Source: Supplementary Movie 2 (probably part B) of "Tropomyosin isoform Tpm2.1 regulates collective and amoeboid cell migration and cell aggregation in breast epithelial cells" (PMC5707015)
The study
The authors use siRNA or shRNA to lower Tpm2.1, an actin filament binding protein, in non-transformed human MCF10A breast epithelial cells, and test what this does to cell migration and cell aggregation.

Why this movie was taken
It belongs to the single cell migration assay. siRNA-transfected cells were detached, plated sparsely in complete medium on fibronectin-coated plates and left for 2 hours; unattached cells were washed off and the rest filmed. Part A is control cells and part B is Tpm2.1-silenced cells. The file carries no treatment label; file order suggests part B, but this is not certain. Single-panel DIC (transmitted light, grey relief) time-lapse with no fluorescent marker. The methods give one image every 2 min for 6 hours; the printed clock runs from 0 to 6 hours. Scale bar 20 µm.

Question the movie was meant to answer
How do individual cells change shape, spread and move on fibronectin over these hours, for comparison between control and Tpm2.1-silenced cells?

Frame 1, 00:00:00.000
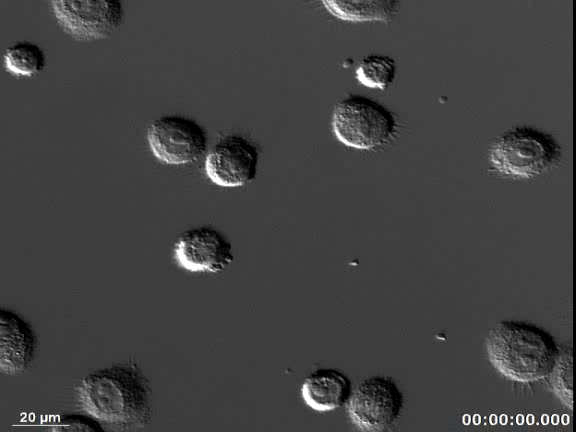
These are MCF10A cells, non-transformed human breast epithelial cells, meeting fibronectin as individuals rather than as a sheet. Integrins bind the fibronectin and link it to actin: polymerisation pushes out filopodia and lamellipodia, while myosin II pulls on actin bundles anchored at adhesions. A cell migrates when these activities become asymmetric, with protrusion at one side and retraction at the other. Tropomyosins such as Tpm2.1 wrap along actin filaments and help set which filaments are stable and contractile, so lowering Tpm2.1 could shift the balance between spreading, tension and movement. Whether these cells are silenced is not certain.

About two hours after plating, the population is caught at different stages of spreading. The least spread cells are still compact, about 15 µm across, with steep DIC relief, and one has knobbly edges that are probably blebs, where membrane bulges from the cortex. Others have flattened into discs of 20–30 µm, thin enough that the nucleus and probably nucleoli show through. Many bear radial spikes, probably filopodia testing the substrate, although retraction fibres would look similar. Most outlines are nearly round, so few cells have committed to a front and rear. A few already sit against neighbours, which may influence their later movement.

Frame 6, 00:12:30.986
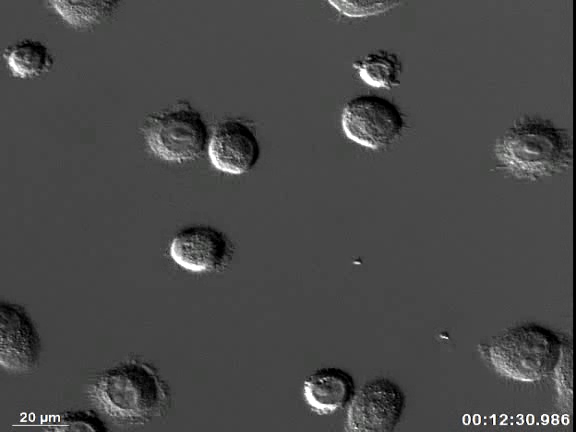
Over these 12 minutes the lone cell below the touching pair switches from blebbing to spreading. Its rounded bulges enlarge by about 5 min, then vanish, and a thin, spiky fringe grows mostly from one side while the rest of its edge turns smooth. Bulges that come and go within minutes support the earlier reading of blebs: pressure from the contracting cortex lifts the membrane where it is weakly attached. The cell probably calms as actin polymerisation and new integrin adhesions take over at its edge. The small compact cells at the upper left and upper right still have knobbly edges, so the switch is not synchronised.

Flatter cells are extending their margins. The left cell of the pair stays a smooth disc until about 7 min, then pushes out a ragged, spiky skirt, while its partner shifts about 5 µm and closes the gap. The lower-left cell broadens a thin lamella with probable ruffles on one side, an early asymmetry but not yet sustained migration.

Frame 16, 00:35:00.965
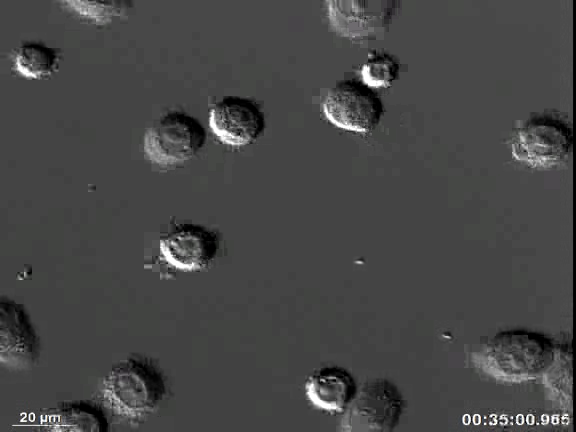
Individual cells now begin to displace, but spreading proves reversible. The right cell of the touching pair moves about 10 µm up and away, opening a gap by about 25 min, so that contact was too weak or too brief to hold them. Its partner largely stays put and loses most of its spiky skirt. The large cell at the upper right also travels about 9 µm left and up, meeting its small neighbour. Its leftward corner by 25 min and fine trailing spikes, probably retraction fibres, suggest a temporary front and rear.

The lone cell corrects my earlier reading of a one-way switch: its fringe withdraws by about 17 min, it stays smooth, then bulges erupt on the opposite side at 30 min and mostly subside by 35. Cortical contraction probably still competes with adhesion and actin-driven protrusion. The top and lower-right cells broaden thin lamellae, while the lower-left cell's has shrunk. Block compression now obscures the finest edge detail.

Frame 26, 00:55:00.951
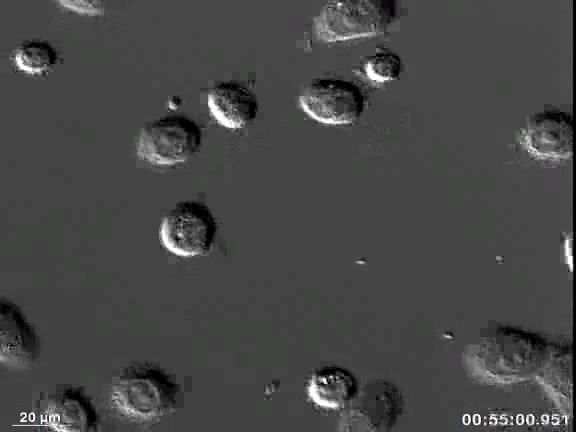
Several cells now hold a direction long enough to migrate, although most still crawl as compact bodies without a broad, flat front. The large upper-right cell keeps moving left, another 8–9 µm, and elongates along its path. It pulls clear of its small neighbour while faint streaks persist behind it, supporting the earlier retraction-fibre reading: adhesions probably release last at the rear. The right cell of the former pair creeps about 7 µm upward, stretching into an oval at 45 min and then rounding, as if extension and contraction alternate.

The lone cell stays knobbly until about 40 min, then becomes a smooth, steep-edged disc by 50 and shifts some 7 µm upward, so it can move without a wide lamella. The top cell instead becomes angular with a straight lower edge, probably contractile actin pulled taut between adhesions. The compact upper-left and bottom cells barely move, so responses remain highly uneven.

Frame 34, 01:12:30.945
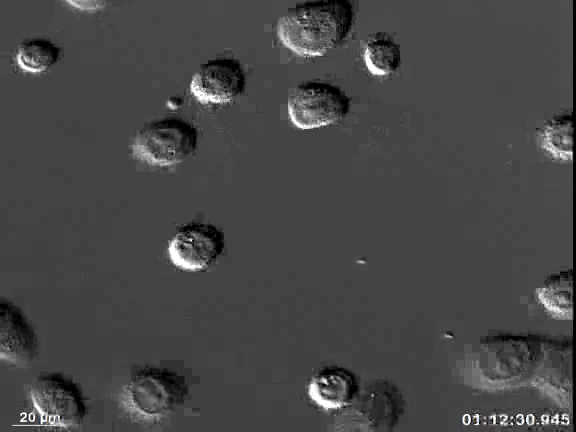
Migration now becomes clearer, and the fastest cells still do it as rounded or oval bodies. The top cell travels about 13 µm left, roughly 0.7 µm/min. It first pushes a ragged, thin margin ahead, then gathers into a smoother disc by about 1 h 10 min. Its straight lower edge is gone, so that probable taut actin span was temporary: adhesions there probably released as the body caught up. The right cell of the former pair is nearly still until about 57 min, then advances some 10 µm up and left with a lumpy leading side. A fine strand trails toward its old partner, probably a retraction fibre.

The lone cell reverses its upward drift, moving about 5 µm down and left and then 5 µm right while becoming more compact. Its polarity therefore seems short-lived, as if no protrusion stabilises a lasting front. The large upper-right cell keeps its leftward course but slows to about 6 µm and turns angular. The compact upper-left and bottom cells remain almost stationary.

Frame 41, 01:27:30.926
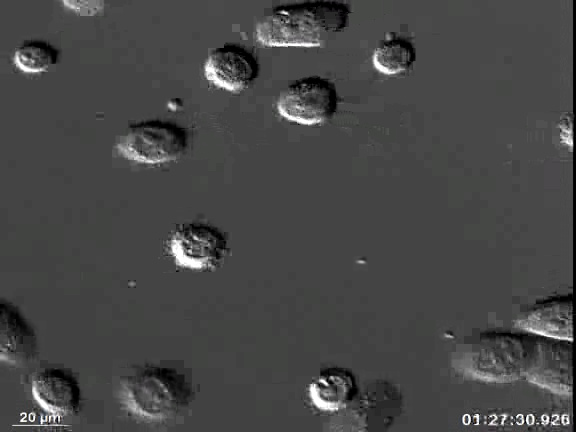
Polarity is strengthening in some cells and being redirected in others. The top cell advances its left edge about 7 µm while its rear barely follows, stretching to roughly 32 µm. Its lower margin straightens again after about 1 h 20 min, so the earlier taut edge was not a one-off; contractile actin probably re-forms between adhesions each time the front outruns the body. The left cell of the former pair, long stationary, now tapers leftward behind a thin margin and creeps about 4 µm. Its old partner instead turns back up and right, about 7 µm, losing its ragged left margin and becoming a smooth oval.

The lone cell resumes blebbing by 1 h 15 min and goes nowhere, as if cortical contraction without a dominant front yields no net movement. At the right margin, a cell slides about 9 µm down and flattens lengthwise against the lower-right cells. Cadherin adhesion could hold it there, but crowding would look similar.

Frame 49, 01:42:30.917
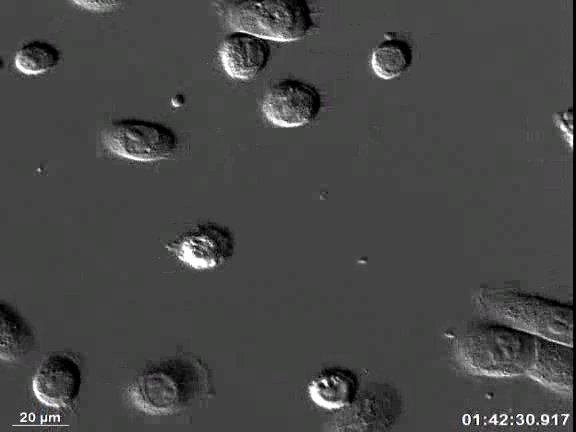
The top cell completes the cycle it began earlier. Its rear now catches up by about 11 µm, so the body travels roughly 10 µm left, leaving fine spikes behind that are probably retraction fibres. The taut lower edge curves again by about 1 h 35 min, consistent with adhesions releasing. By 1 h 40 min it touches the right cell of the former pair, which moved about 5 µm up and right. Neither recoils yet, but this is too brief to tell adhesion from passive contact.

Spreading also becomes more polarised. At the right margin, the upper cell sends a thin lamella about 14 µm along its neighbour, and the lower-left cell builds a broad lamella away from its nucleus. The left cell of the former pair smooths into an elongated oval and creeps about 4 µm left. The lone cell gathers its blebs on its left side, ending in a small point, but shifts only about 2 µm: its cortex is asymmetric, probably without enough traction to move far. The compact upper-left and bottom cells stay put.

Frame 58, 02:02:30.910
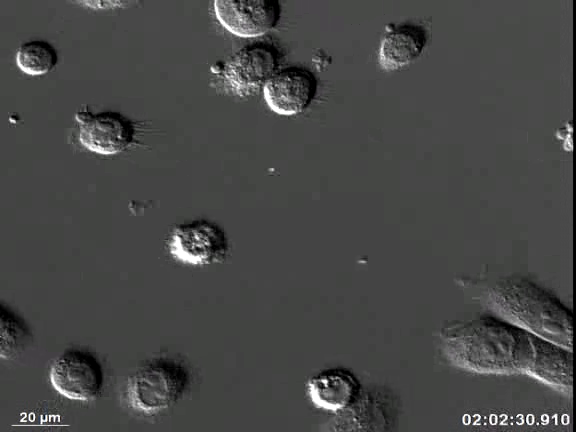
Migration and cell contact now seem to shape each other. The right cell of the former pair, pressed against the top cell, pushes a broad, ragged margin toward its free lower-left side from about 1 h 47 min. By 2 h the top cell has rounded up and slipped about 6 µm left, opening a narrow gap, while the large upper-right cell has come into contact instead. A front forming on the open side resembles contact inhibition of locomotion, but one case could be chance. The touch with the top cell was evidently not a durable adhesion.

Its old partner completes a stride: the rear shortens and the body advances about 12 µm left, leaving roughly 10 µm spikes that now look convincingly like retraction fibres. The knob at its front is captured debris, not a bleb.

The small upper-right cell finally elongates and creeps up and right. Protrusions elsewhere fail: the lower-left cell's lamella withdraws, and the right-margin lamella tapers, then pulls back, leaving a remnant. The lone cell keeps blebbing almost in place.

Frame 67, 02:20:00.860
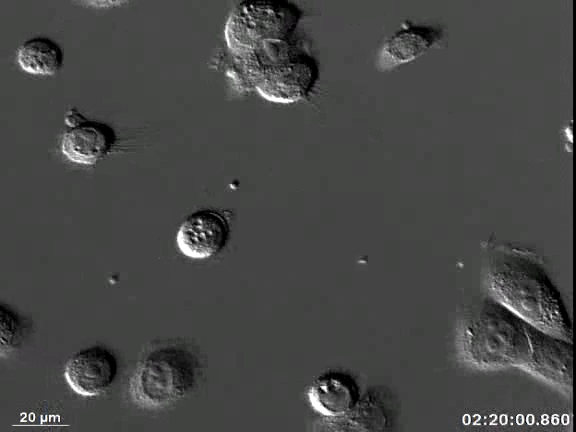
The cells at the top now cluster, which weakens my contact-inhibition reading. The top cell comes back down about 5 µm, closing its gap by about 2 h 7 min and then flattening against the cell it had left. That middle cell ends up wedged between it and the large upper-right cell, still with a thin margin on its free side. Cadherin adhesion could be holding the three together, but the movie cannot separate that from crowding, and the earlier separation shows such contacts can be reversible.

The lone cell stops blebbing between about 2 h 7 and 2 h 12 min, becoming a smooth disc. Round internal bodies, perhaps vacuoles, already faintly visible while it blebbed, now stand out. Cortex and membrane have probably re-coupled, but no lamella follows, so calming alone does not make it spread.

The left cell of the former pair creeps another 7 µm left, its retraction fibres still anchored behind. The small upper-right cell stretches into a spindle. At the right margin, the upper cell exchanges its narrow leftward tip for a broad upward front, while its neighbour's left edge retracts and widens.

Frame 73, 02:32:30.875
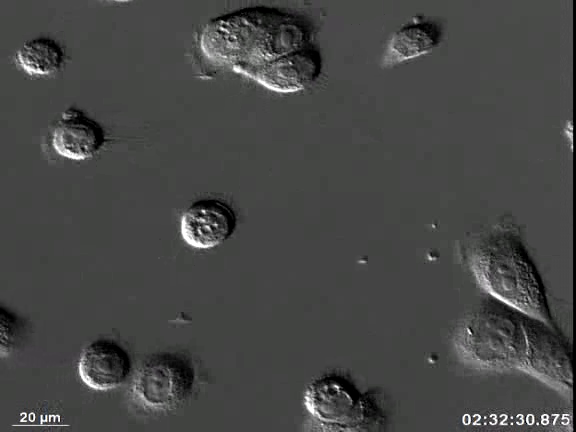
The top cells now remodel as a cluster rather than simply touching. Their chain folds into a compact triangle as the vacuolated upper cell swings about 10 µm left and down; the middle cell's ragged margin pulls in by about 2 h 30 min, leaving a smooth, taut lower outline and a straight cell-cell boundary. Cadherin adhesion with cortical actin tension probably drives this, which makes crowding alone less likely, though the boundary may still be temporary. The vacuolated cell meanwhile raises a thin ragged fringe on its own free left side.

At the right margin, the upper cell shows clear front-rear polarity: its nucleus moves about 9 µm up and left behind a broad thin front, while its rear narrows to a tail along its neighbour.

The lone cell revises my last note: calming was followed by protrusion. A faint fringe forms on its upper side by about 2 h 27 min and the body shifts some 4 µm that way. The left cell creeps on as its retraction fibres thin to few strands. At lower left, the round cell moves about 4 µm to meet its neighbour, whose lamella has shrunk. The compact bottom cell, round since the start, begins to lose its steep edge.

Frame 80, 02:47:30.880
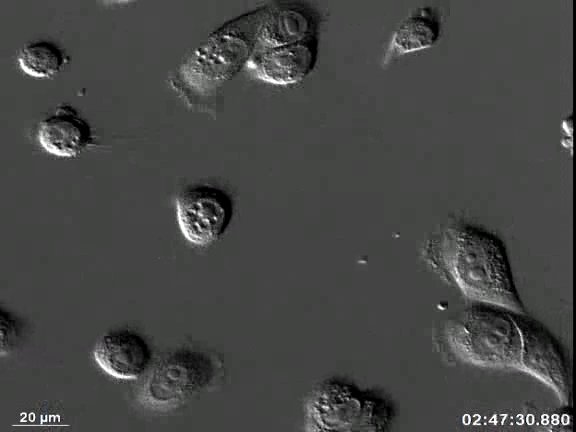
Cells in contact now protrude away from their neighbours without letting go. In the top cluster, the vacuolated cell turns its fringe into a broad, ragged lamella toward its free lower-left side from about 2 h 35 min, and its vacuoles follow by some 10 µm. The smooth lower outline opens into a notch, so the taut triangle was temporary, but the cells stay joined. At lower left, the round cell presses about 7 µm toward its neighbour, which spreads a thin margin on the opposite side and shifts its nucleus about 5 µm that way. Contact probably suppresses Rac-driven actin assembly locally, as cadherin contact lowers Rac1 activity within minutes in MDCK cells (PMC3055898), favouring a front at the free edge; this revives contact-biased polarity without the separation I inferred earlier.

The upper right-margin cell redirects its front from upward to leftward, its nucleus and rear both advancing about 11 µm along its neighbour. The lone cell becomes a teardrop with an upper-left corner, moving about 4 µm. The compact bottom cell now spreads, hours later than the others: its steep rim fades and its nucleus and many small internal bodies come into view.

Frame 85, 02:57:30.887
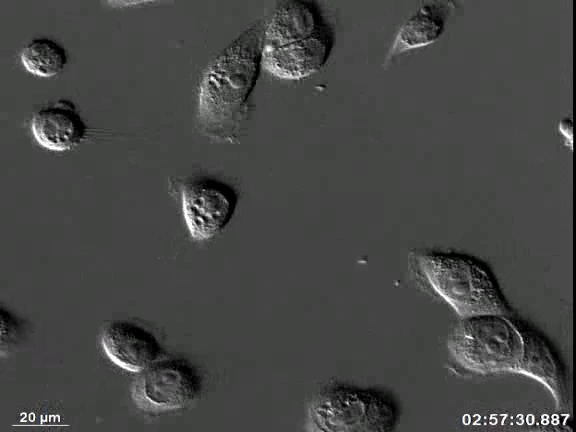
The cells now show how short-lived most polarity here is: one front drives real migration while others collapse. The vacuolated cell turns its lamella from lower-left to straight down, its vacuoles following by about 8 µm, and stretches to roughly 44 µm or more. Its upper end thins to a tail still touching the other two cells, which round into a tight doublet with a straight boundary. Traction at the front is probably pulling against a shrinking, cadherin-like contact.

At lower left, the spread cell withdraws its free-side margin and its nucleus drifts back about 4 µm, so contact did not stabilise that front as I suggested. The pair becomes compact with a narrow junction, perhaps because contraction outweighs protrusion.

The upper right-margin cell narrows its ragged front into a corner above a straight, probably tensed edge, its nucleus advancing about 8 µm; the cell below loses its thin left skirt. The lone cell becomes triangular with a fresh small fringe at its upper-left corner but barely moves. The bottom cell keeps flattening until its once steep rim has almost gone, so a long compact phase does not preclude spreading.

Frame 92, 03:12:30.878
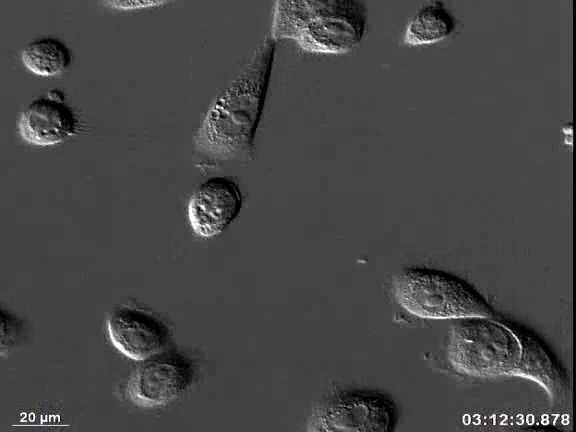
The vacuolated cell keeps its downward front and now migrates against its own tether. Its vacuoles and nucleus follow about 13 µm, while its rear thins into a long tail joined to the top pair and the cell reaches roughly 50 µm. Meanwhile the pair moves up and right, its visible nucleus by about 15 µm, and the side facing the tail is drawn into a flat sheet with an angular corner. Opposed traction is probably loading a cadherin-like contact that holds, so my "shrinking" contact is mechanically stronger than I implied.

Elsewhere, rear release dominates. The small upper-right cell loses its tail between about 3 h 2 and 3 h 7 min and becomes compact; the left cell advances about 5 µm as its retraction fibres shorten. The upper right-margin cell slides about 10 µm left and slightly down, then smooths its ragged front by 3 h 12 min, keeping a tail on its neighbour.

The lone cell withdraws its fringe and rounds into an oval, another failed front. It does so before the vacuolated cell's margin, now only a few micrometres away, visibly touches it.

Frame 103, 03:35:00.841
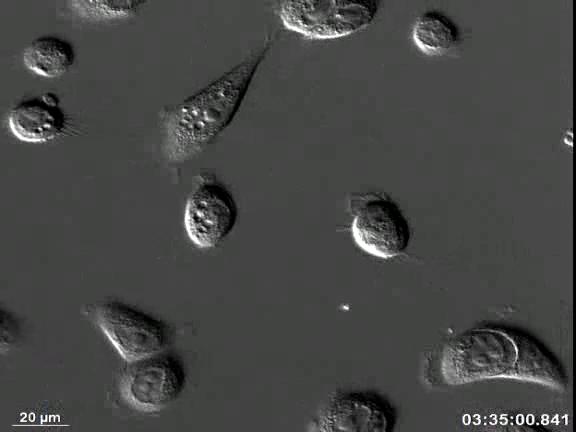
The upper right-margin cell gives this movie's clearest example of migration limited by rear release. It pushes a ragged front up and left by 3 h 17 min while its tail still touches the neighbour. Between 3 h 20 and 3 h 22 min the tail lets go and the body jumps about 9 µm and rounds, probably recoil of tensed actomyosin. It then travels another 15–18 µm more slowly, behind a small ruffling fringe. Its two former companions stay joined, and their lower edges merge into one smooth, probably tensed arc as the left cell's broad margin shrinks.

The vacuolated cell redirects its front to the lower left, its vacuoles shifting about 10 µm. The top doublet rounds and loses its drawn-out corner, while the thinning tail stays put, now barely touching. That corrects my strong-contact reading: substrate adhesion probably held much of that tail.

The lone cell raises a small fringe toward the vacuolated cell, yet its body drifts about 4 µm the other way. At lower left, the upper cell stretches a tapered corner away from its partner.

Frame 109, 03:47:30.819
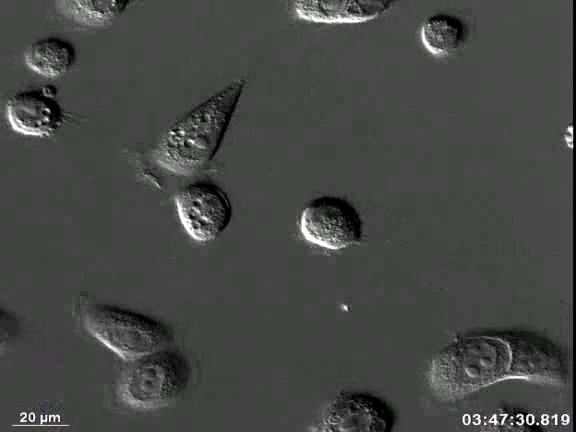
Rear release now frees the vacuolated cell. Its tail slips out of contact with the top doublet by about 3 h 37 min and draws in about 18 µm in steps, pausing until about 3 h 40 min, while the vacuoles advance roughly 6 µm. This suggests substrate adhesions failing in turn under contractile load. Its front meets or nearly meets the lone cell and breaks into ragged strands. The lone cell loses its small fringe and points a corner toward it, but shifts only 2–3 µm; neither clearly recoils.

The freed right-margin cell travels about 18 µm left, roughly 1.5 µm/min, along an arc. Its fringe shifts from the upper left to the left and then underneath before disappearing, and the body turns the same way. Actin assembly at the fringe probably steers this compact cell.

Its former companions flatten, the left one pushing its margin out and then downward, breaking their tensed arc. In the lower-left pair, the upper cell lengthens its corner about 5 µm while the lower one spreads; both stay joined.

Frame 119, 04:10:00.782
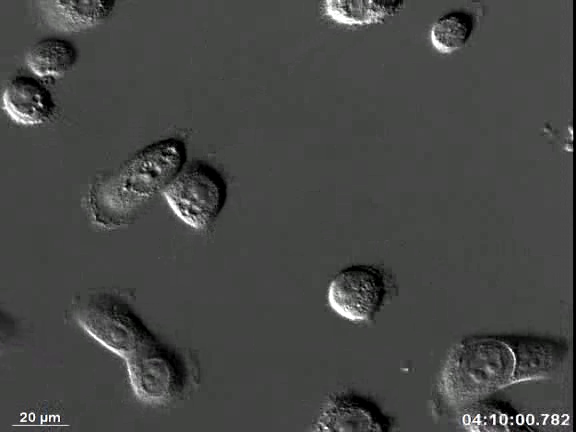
Steering now tracks the position of the actin front in the freed, compact cell. It covers roughly 35 µm at about 1.5 µm/min, curving from down-left through down to the right. Its thin fringe shifts from the lower left to underneath by 3 h 55 min, then to the right by about 4 h 2 min, and the body follows. Polarity is therefore persistent but rotating; probably Rac-driven actin assembly drifts round the edge rather than switching off.

The vacuolated cell now migrates smoothly. Its rear advances about 30 µm without the earlier pauses while its length stays near 45 µm, so adhesion release probably keeps pace with front growth. It slides past the lone cell, its front re-forming beyond the contact. The lone cell stays touching, shifts about 7 µm up and left, and briefly raises a fringe on its free side.

The lower-left pair stretches end to end with margins facing outward, consistent with contact-biased polarity. The left cell, its retraction fibres still trailing, closes on the compact upper-left cell, and the captured particle on its upper side comes to lie between them.

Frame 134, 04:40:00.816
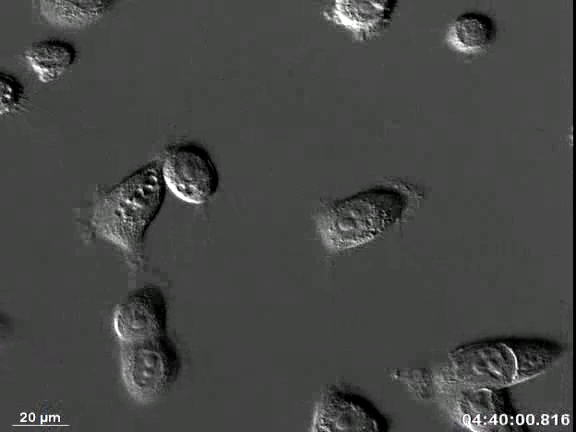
The freed compact cell completes its turn and then gives up its single front. Its fringe rotates from the right to the top by 4 h 20 min and then leftward; the body follows up and left at about 2 µm/min, supporting the rotating-polarity idea. From about 4 h 30 min, thin margins appear at both its left and upper-right ends. It flattens until its nucleus shows and nearly stalls: opposing fronts and more adhesion probably cancel its drive.

The vacuolated cell's smooth migration was also temporary. Its lower-left front collapses by 4 h 35 min, then re-forms as separate left and downward protrusions, while its rear stays against the lone cell. So it did not simply slide past. The lone cell points a corner downward, then withdraws it and rounds up about 8 µm higher.

The lower-left pair loses its outward margins and contracts upright. At lower right, a third cell spreads up beneath the pair, and the left cell sends a narrow protrusion about 17 µm leftward, to captured debris. The left cell crawls almost out of view, fibres still trailing, leaving its captured particle on the compact upper-left cell: the particle holds on to the cell that stays.

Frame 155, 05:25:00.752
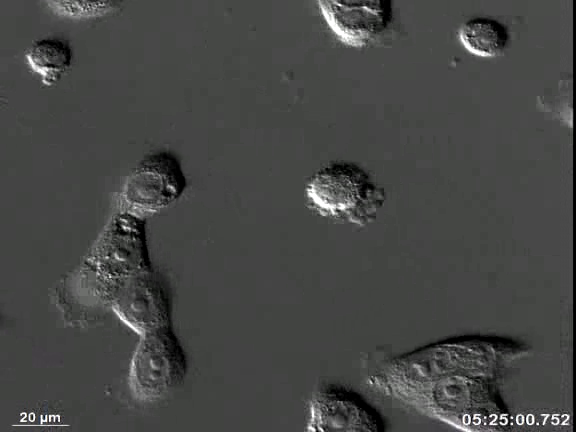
The freed compact cell shows that its two-ended stall was temporary. By about 4 h 47 min its left end has pulled in, and it rounds up behind an upper-right fringe, so one front won. The fringe then drifts to the top, left and underneath, and the body follows through an arc of roughly 75 µm at about 1.7 µm/min. This is the same rotational direction as before, suggesting a built-in bias in where actin assembles. By 5 h 25 min its lower-right edge is lobed, by ruffles or blebs.

The vacuolated cell extends down to the lower-left pair by about 4 h 55 min while keeping the lone cell at its rear, linking four cells in a chain. It later builds a broad lamella on its free lower-left side, again consistent with contact-biased polarity. The lone cell shifts about 12 µm left and flattens, perhaps aided by this contact.

At lower right, the cells spread into a triangular group, their bright curved boundary fading as they flatten, probably from a change in contact height rather than fusion.

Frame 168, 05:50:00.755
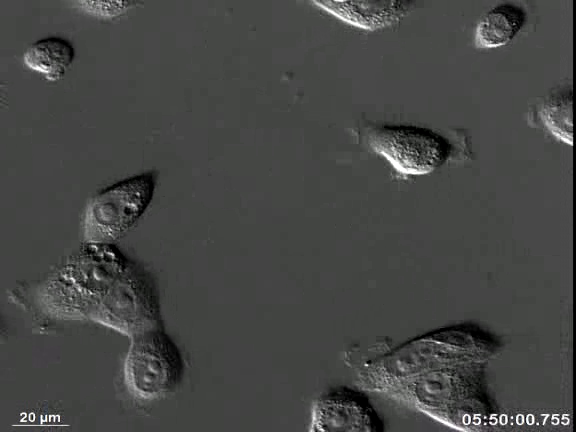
The freed compact cell continues its counterclockwise arc, then becomes two-ended again. At about 5 h 27 min ruffles ring nearly its whole edge, but within five minutes they resolve into one thin front at the right and top. The body curves along some 37 µm, slowing after about 5 h 40 min from 1.7 to about 1 µm/min as thin margins appear at opposite left and right ends and it stretches. This repeats the earlier stall, so probably actin assembly periodically splits between two competing sites; the rotational bias persists, though in one cell only.

The vacuolated cell moves while its left lamella ruffles: its vacuoles advance about 12 µm down and left, though compression breaks up the lamella's fine edge. The lone cell follows, its nucleus moving about 14 µm, with a broad end at the contact and a pointed rear on the free side. Dragging might instead taper the contact side, so active following seems likelier, and contact does not always force a front outward.

At lower right, the group ruffles leftward while its opposite tip retracts about 9 µm.

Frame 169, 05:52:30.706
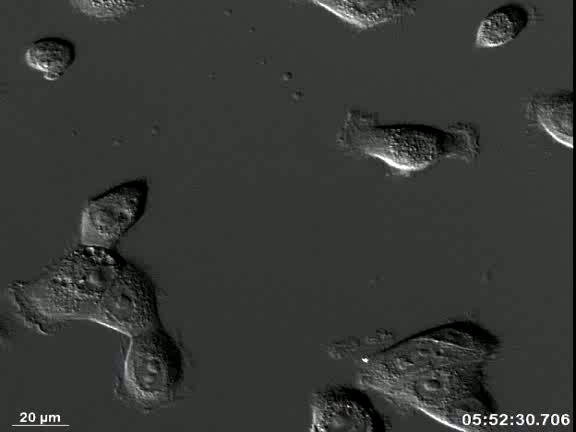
The freed compact cell is pulled in two directions, and its migration has almost stopped. The thin margins at its left and right ends widen into ruffling fans joined to the thick body by narrower necks, and the cell lengthens from about 43 to 50 µm while its body shifts only 1–2 µm. Actin is probably polymerising at both ends with neither front winning. The concave lower edge near the left neck suggests contractile actin under tension between them.

The lone cell's pointed rear draws in about 4 µm while its nucleus moves about 2 µm toward the vacuolated cell and their boundary stays intact. Rear retraction fits following, though tension across the contact could contribute. The vacuolated cell's front hardly advances but is clearly a continuous ruffling lamella, so it is still assembling actin there without gaining ground. The compact upper-left cell stays put.

